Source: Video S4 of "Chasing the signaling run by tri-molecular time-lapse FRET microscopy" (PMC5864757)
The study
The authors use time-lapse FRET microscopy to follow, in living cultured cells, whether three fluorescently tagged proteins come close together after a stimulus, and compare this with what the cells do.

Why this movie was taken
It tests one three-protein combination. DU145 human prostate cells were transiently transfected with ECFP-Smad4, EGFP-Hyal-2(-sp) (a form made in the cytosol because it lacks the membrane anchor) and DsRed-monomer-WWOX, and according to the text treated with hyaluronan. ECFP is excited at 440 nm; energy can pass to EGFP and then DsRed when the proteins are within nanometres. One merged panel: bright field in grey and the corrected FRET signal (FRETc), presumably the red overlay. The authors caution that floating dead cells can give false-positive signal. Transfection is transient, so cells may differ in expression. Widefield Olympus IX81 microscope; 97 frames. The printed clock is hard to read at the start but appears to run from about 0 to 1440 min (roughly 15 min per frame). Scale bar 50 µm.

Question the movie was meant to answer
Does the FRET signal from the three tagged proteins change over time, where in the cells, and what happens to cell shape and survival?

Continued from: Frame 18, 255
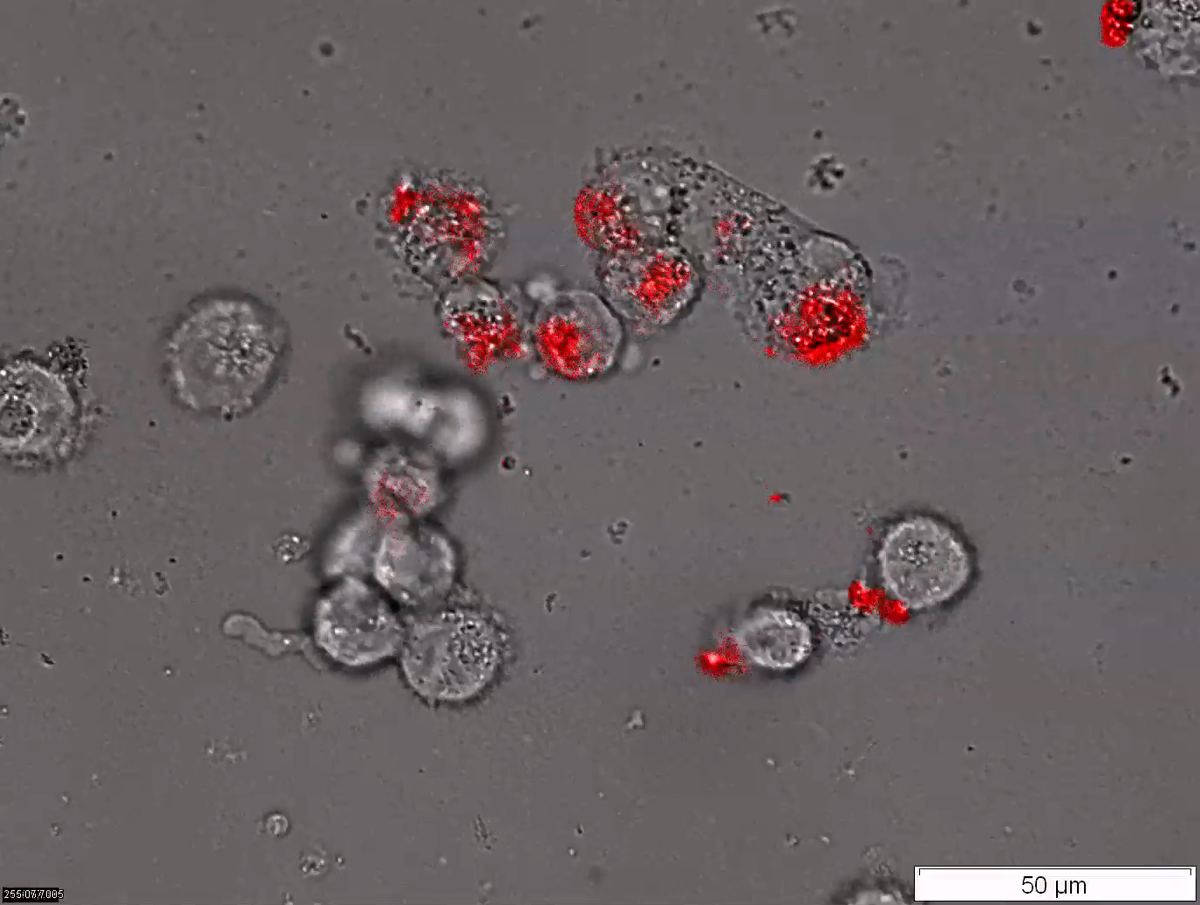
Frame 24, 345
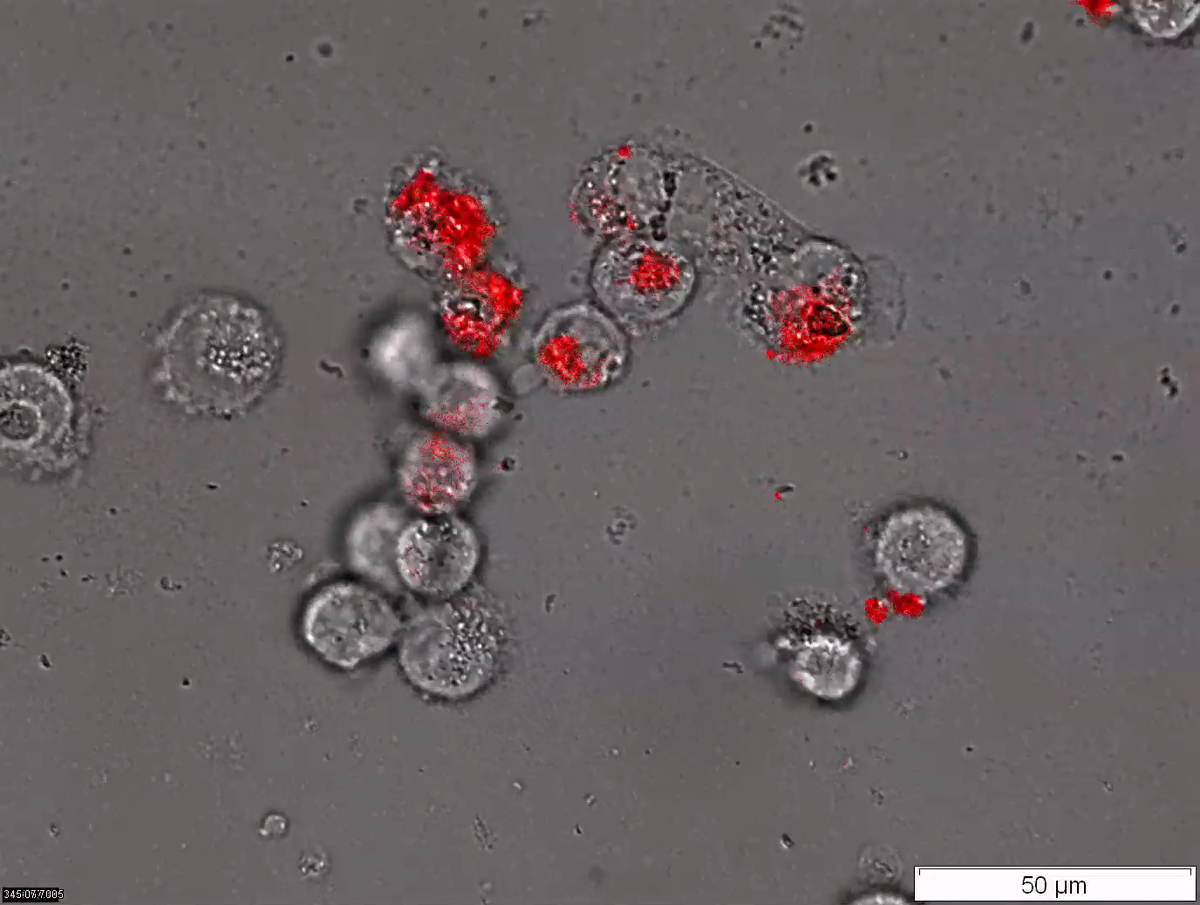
Smad4, cytosolic Hyal-2 and WWOX report stronger proximity in the isolated pair. FRETc rises sharply at 285 and remains high, filling a continuous band across the cells' junction. Over the same period the outer cell of the spread sheet falls from a dense patch to scattered spots, so a uniform measurement drift cannot explain both. Local protein accumulation or assembly is plausible, but overlap at the contact does not show transfer between cells.

One raised chain cell first shows weak FRETc as it comes into focus at 315, so this gain is probably optical. The right-hand lower cell contracts, extends again at 315–330, then rounds up by 345; its tip signal appears with extension and vanishes on retraction, suggesting a repeatedly protruding or tethered cell. By 270–285 a granular cap fringed with small blebs sits on one side of it, while the rest of its body stays smooth, so cortical instability is local there.

The isolated negative cell now has a thin margin around central granules, favouring re-spreading over the swelling I considered. The club-ended process is gone by 270, retracted or shed, and the off-centre FRETc cell still blebs while intact.

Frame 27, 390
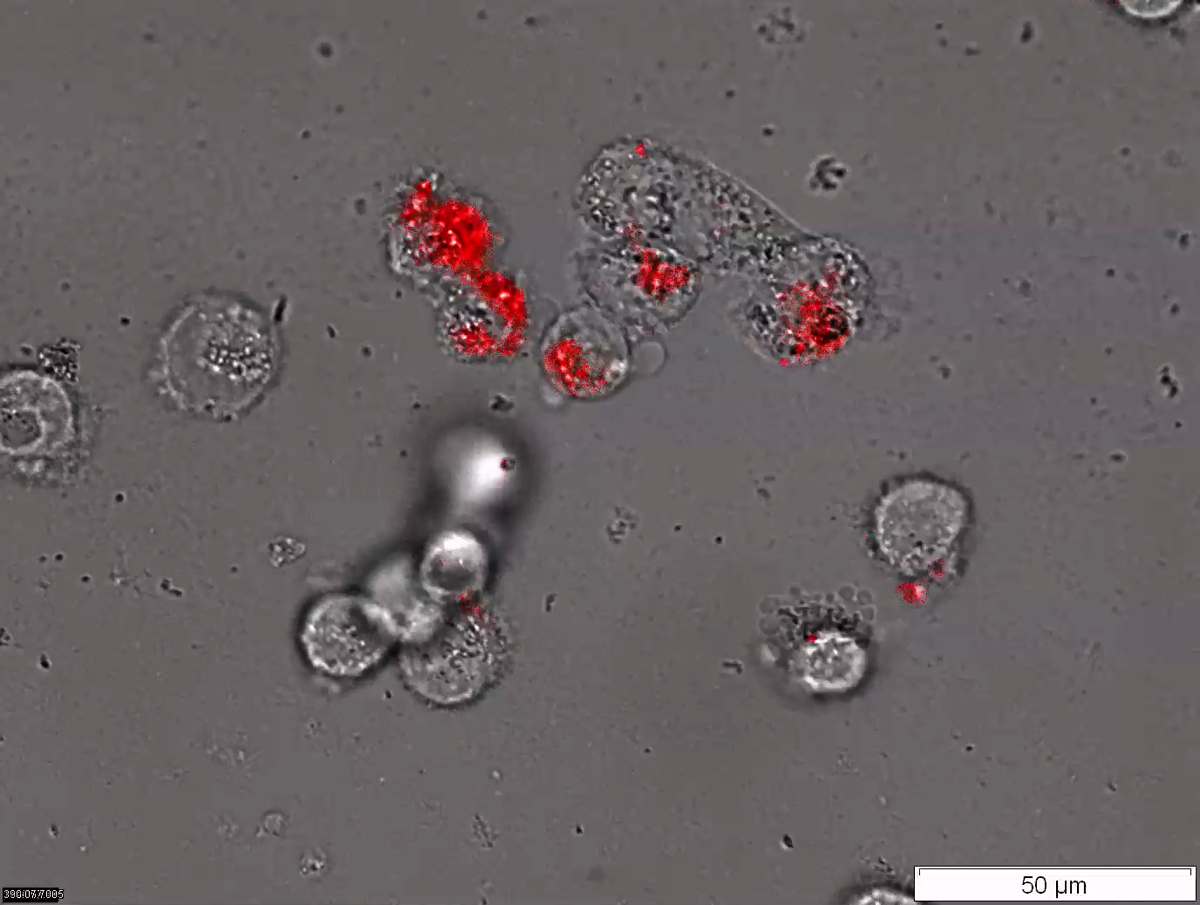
The raised chain abruptly loses its remaining grip between clock 360 and 375 and tips out of the focal plane, leaving a blurred stack still attached to the four cells. Its weakly positive member disappears into the blur, so its FRETc loss says nothing about complexes separating.

Attached cells keep Smad4, cytosolic Hyal-2 and WWOX detectably close. The upper cluster's middle cell changes from a crisp sphere to a flatter, ragged body, yet its FRETc patch persists, so this shape change does not require complexes to separate. The sheet's outer cell loses most of its remaining spots by 375. The off-centre cell forms a larger, clear bleb by 390. FRETc stays out of it, suggesting the complexes are retained in the granular cytoplasm, or too dilute there to detect.

The right-hand lower cell, nearly FRETc-negative, blebs around most of its margin at 360, then confines the blebs to its existing granular cap by 390. The cortex is probably weak but still repaired elsewhere, since the body remains rounded and intact. Positive material between that pair shrinks as the cells part; shed fragments are plausible.

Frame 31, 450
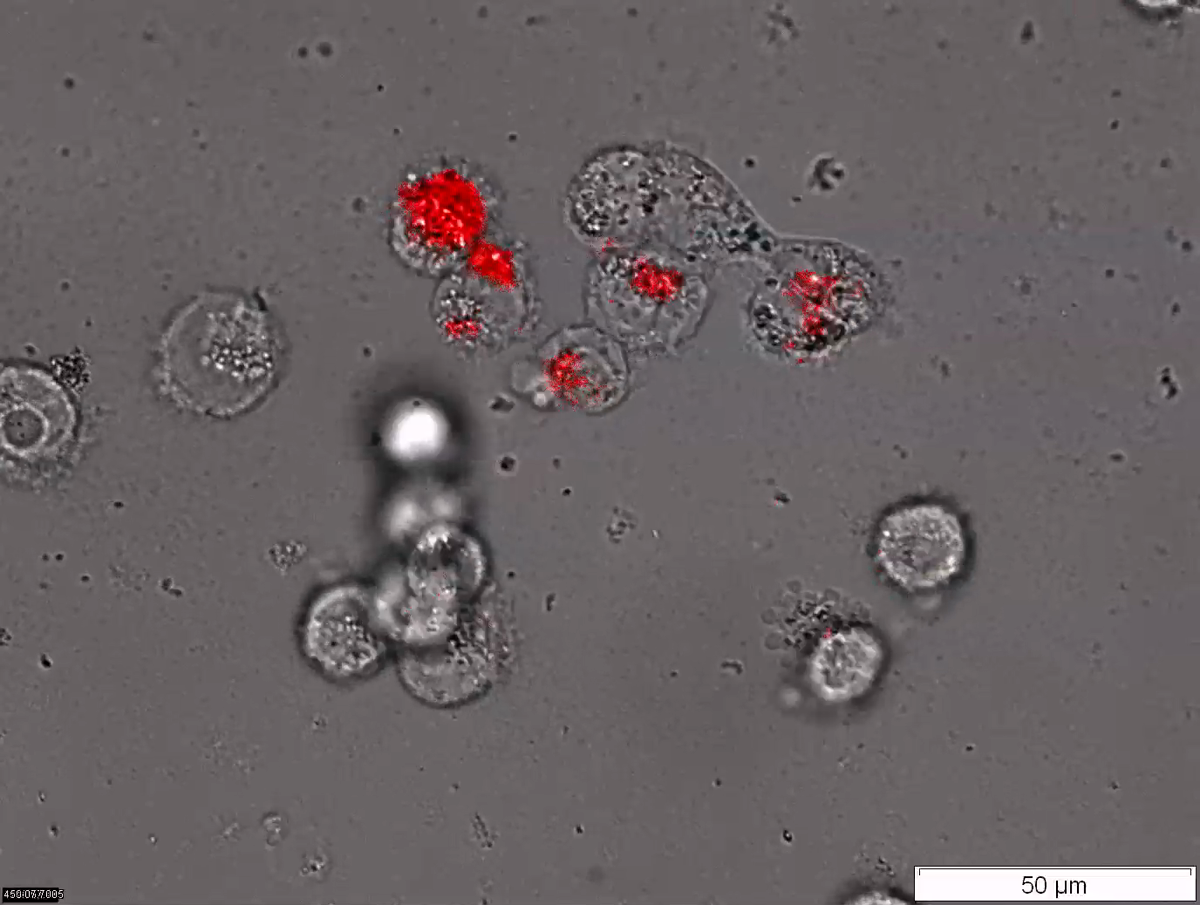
The off-centre FRETc cell is blebbing actively rather than simply breaking down. Its bleb next to the spread cluster disappears by clock 420 while others enlarge on the opposite side, peak near 435 and shrink by 450. Such turnover probably reflects continuing actomyosin contraction and cortex repair, favouring a stressed but living cell. Complexes remain detectable only in its granular body.

In the isolated pair, Smad4, cytosolic Hyal-2 and WWOX become more segregated. The lower cell's continuous FRETc band breaks into a dense cap at the junction and a small opposite patch, leaving the clearing body between them negative. Local accumulation or aggregation is plausible, since freely diffusing complexes should spread out; nuclear entry is not evident.

The mostly negative sheet draws away from its positive end cell, leaving a narrow neck by 450. The right-hand lower cell keeps its bleb cap, consistent with lasting injury, but its body stays intact. The material between that pair has lost FRETc.

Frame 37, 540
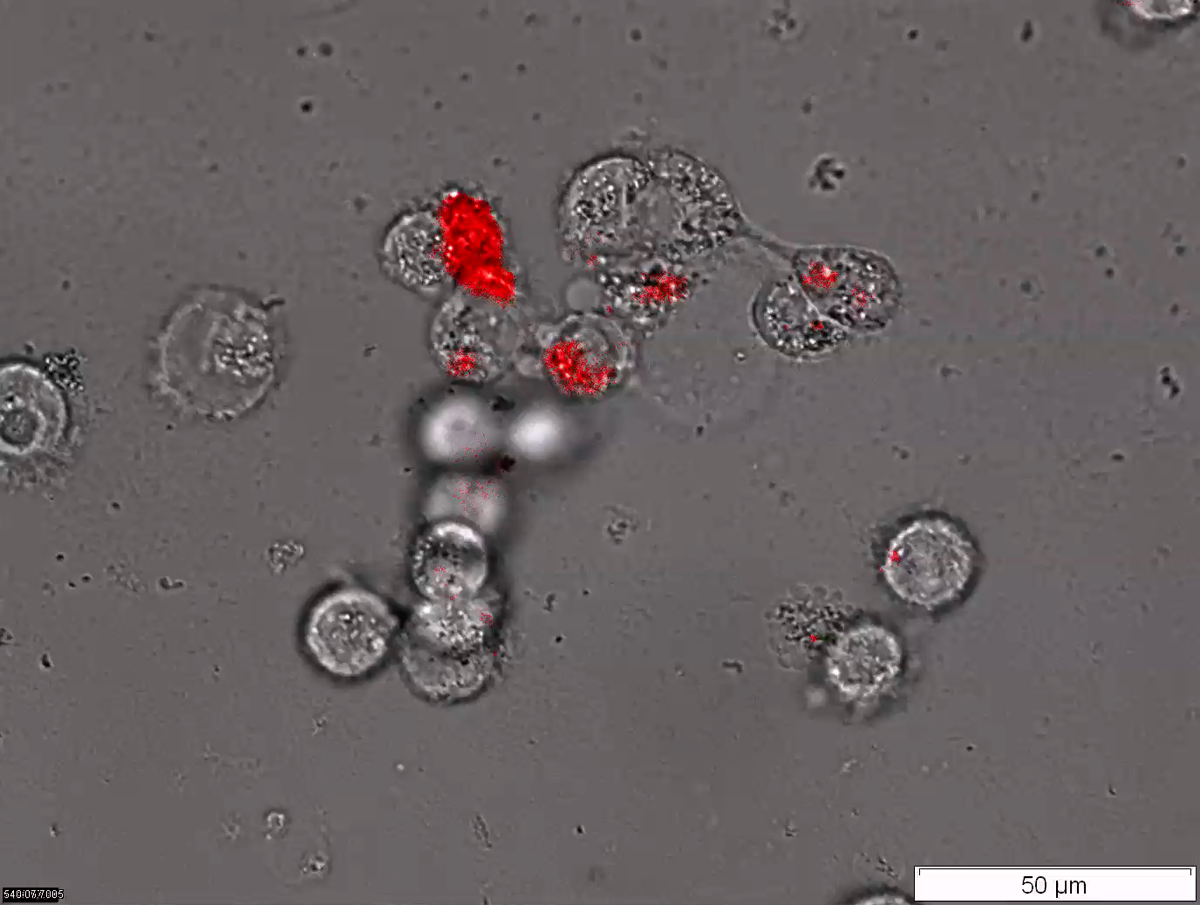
The middle cell of the upper cluster now appears to die. A small clear blister at its margin by clock 465 swells into one smooth balloon by 480, then enlarges and fades until 540, while the granular body collapses to a remnant. Unlike its neighbour's recurring blebs, this balloon does not retract, suggesting that the cortex has failed and water is entering a weakened membrane. It resembles the single-bubble "bubbling cell death" this field describes, though a nuclear origin is not visible here. FRETc stays in the remnant, so Smad4, cytosolic Hyal-2 and WWOX remain close, perhaps in aggregates, rather than filling the balloon. Their complex preceded this death, but cause is unproven.

The off-centre cell still blebs and its FRETc patch grows, suggesting accumulation. In the isolated pair, the dense signal separates from a rounded, mostly negative body, so what I called the upper cell may be two overlapping cells. The sheet's end cell likewise resolves into two bodies, by division or uncovered overlap, as its neck thins to a tether. Faint FRETc in the blurred chain is unreliable.

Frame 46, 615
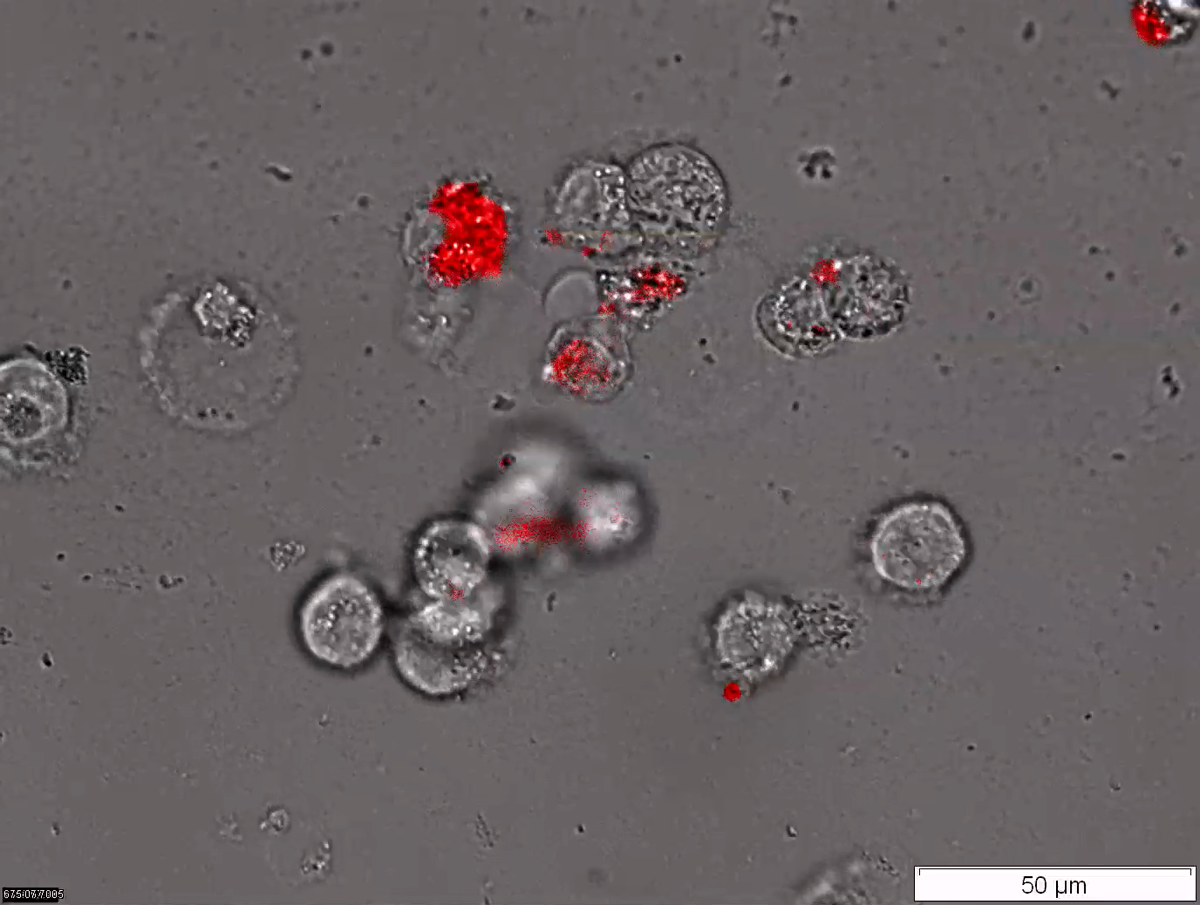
A second death now appears, and a third is probable, by clock 675, the time printed at this point. The isolated pair's lower cell briefly swells at 585 and its small FRETc patch shrinks, then by 600–615 its body abruptly fades to a pale, granular ghost beside a very faint expanding outline. Membrane failure probably let soluble proteins escape; unlike at clock 90, the cell body itself is lost. Its densely FRETc-positive neighbour persists, so strong proximity does not predict who dies first.

The isolated negative cell keeps its thin margin until 645; by 660 its granules have condensed into an eccentric clump and the disc has widened from about 22 to 26 µm and cleared. So abrupt a change favours terminal swelling, separate from the slow re-spreading before it, and it occurs without detectable FRETc. The middle cell's remnant inflates a second smooth bubble while retaining FRETc, fitting trapped or aggregated complexes.

The off-centre cell still blebs and retracts. The sheet's tether disappears by 645 and its two cells round up. The right-hand lower cell rotates with its bleb cap and carries a compact FRETc-positive particle, perhaps a shed fragment. FRETc streaking across the moving, blurred chain is unreliable.

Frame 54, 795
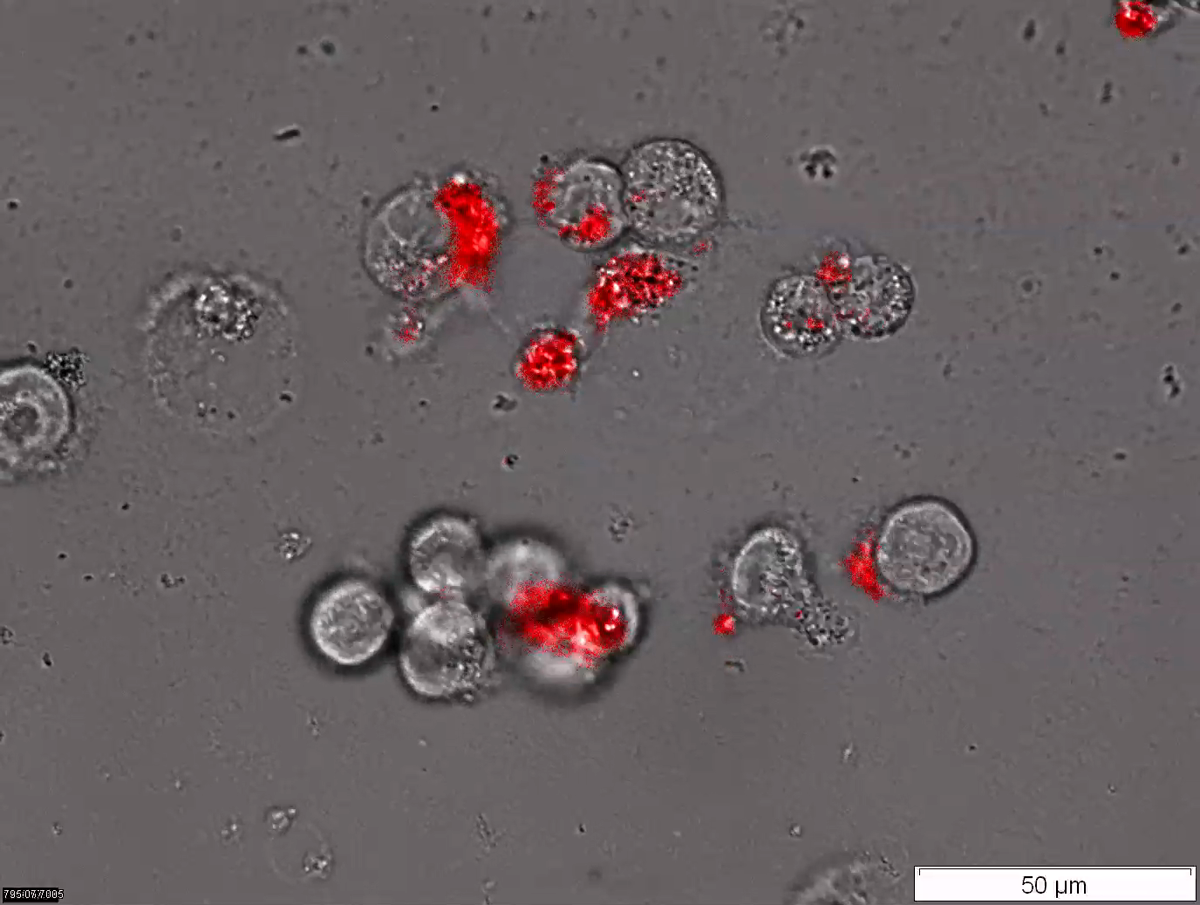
The off-centre cell, which had been blebbing, now shrinks. Its clear cytoplasm is still present at clock 690 and mostly gone by 705–720, leaving by 795 a compact granular body filled with FRETc. Water loss could crowd Smad4, cytosolic Hyal-2 and WWOX together, so the stronger signal need not mean new assembly. Apoptosis-like shrinkage is plausible, but a lasting contraction remains possible.

The middle cell's second bubble takes another course: it distorts by 720, then stretches into a large, faint film between its neighbours, as a failing membrane would, while FRETc stays in the remnant. In the isolated pair, the mostly negative body swells beside its persistently positive neighbour, suggesting failing volume control without strong FRETc of its own. The isolated negative cell's fading disc supports death.

The right-hand upper cell gains a FRETc-positive flank patch from 705; its round body stays negative, so this may be a bleb, attached debris or displaced cytoplasm. The raised chain brightens as it swings down and partly refocuses by 780, so that gain is uncertain. Signal dips across the field at 690 and rises at 705 and again at 795, so these simultaneous changes may include measurement fluctuation.

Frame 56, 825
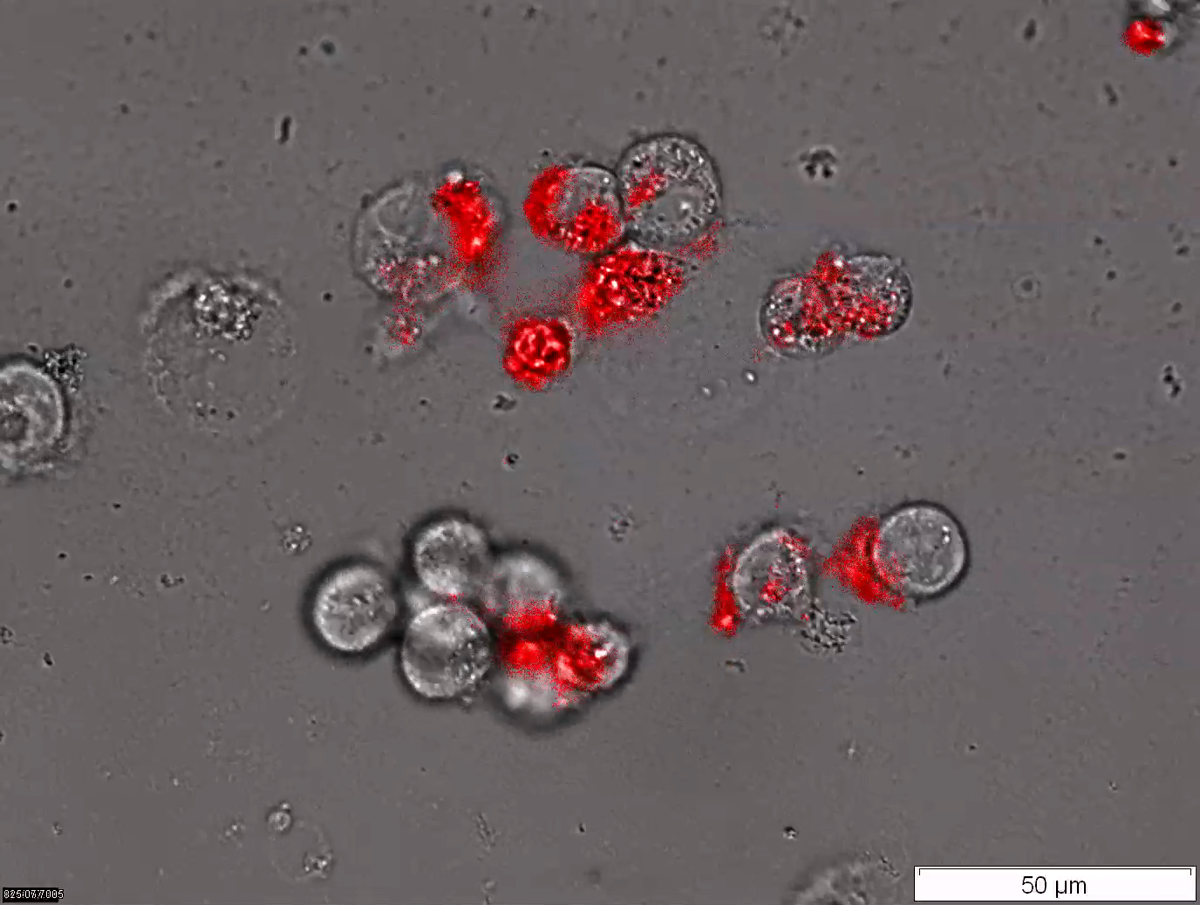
Smad4, cytosolic Hyal-2 and WWOX become detectably close over more of the already positive cells. The two granular cells beside the upper cluster change most: scattered FRETc spots extend stepwise across both bodies and their junction by 825, more than quadrupling their positive area. The outer cell of the former sheet gains a bright crescent and an inner patch, and its partner a first patch. The rise stays confined to certain cells; the four rounded cells and the swollen disc remain essentially negative. New complex formation or accumulation is possible, but many positive cells rise together and a faint halo appears beyond the upper cluster's cells, so drifting correction or display sensitivity probably contributes.

The right-hand lower cell rounds up and narrows its join with its bleb cap, which stays attached. Its FRETc-positive particle lengthens into a band along its flank, so I was probably hasty to favour a shed fragment. New patches overlie its body, but widefield light cannot place them in the nucleus. Its partner's patch broadens into a taper, more like attached cytoplasm than loose debris.

In the isolated pair, the swollen body's edge fades, perhaps as its membrane fails.

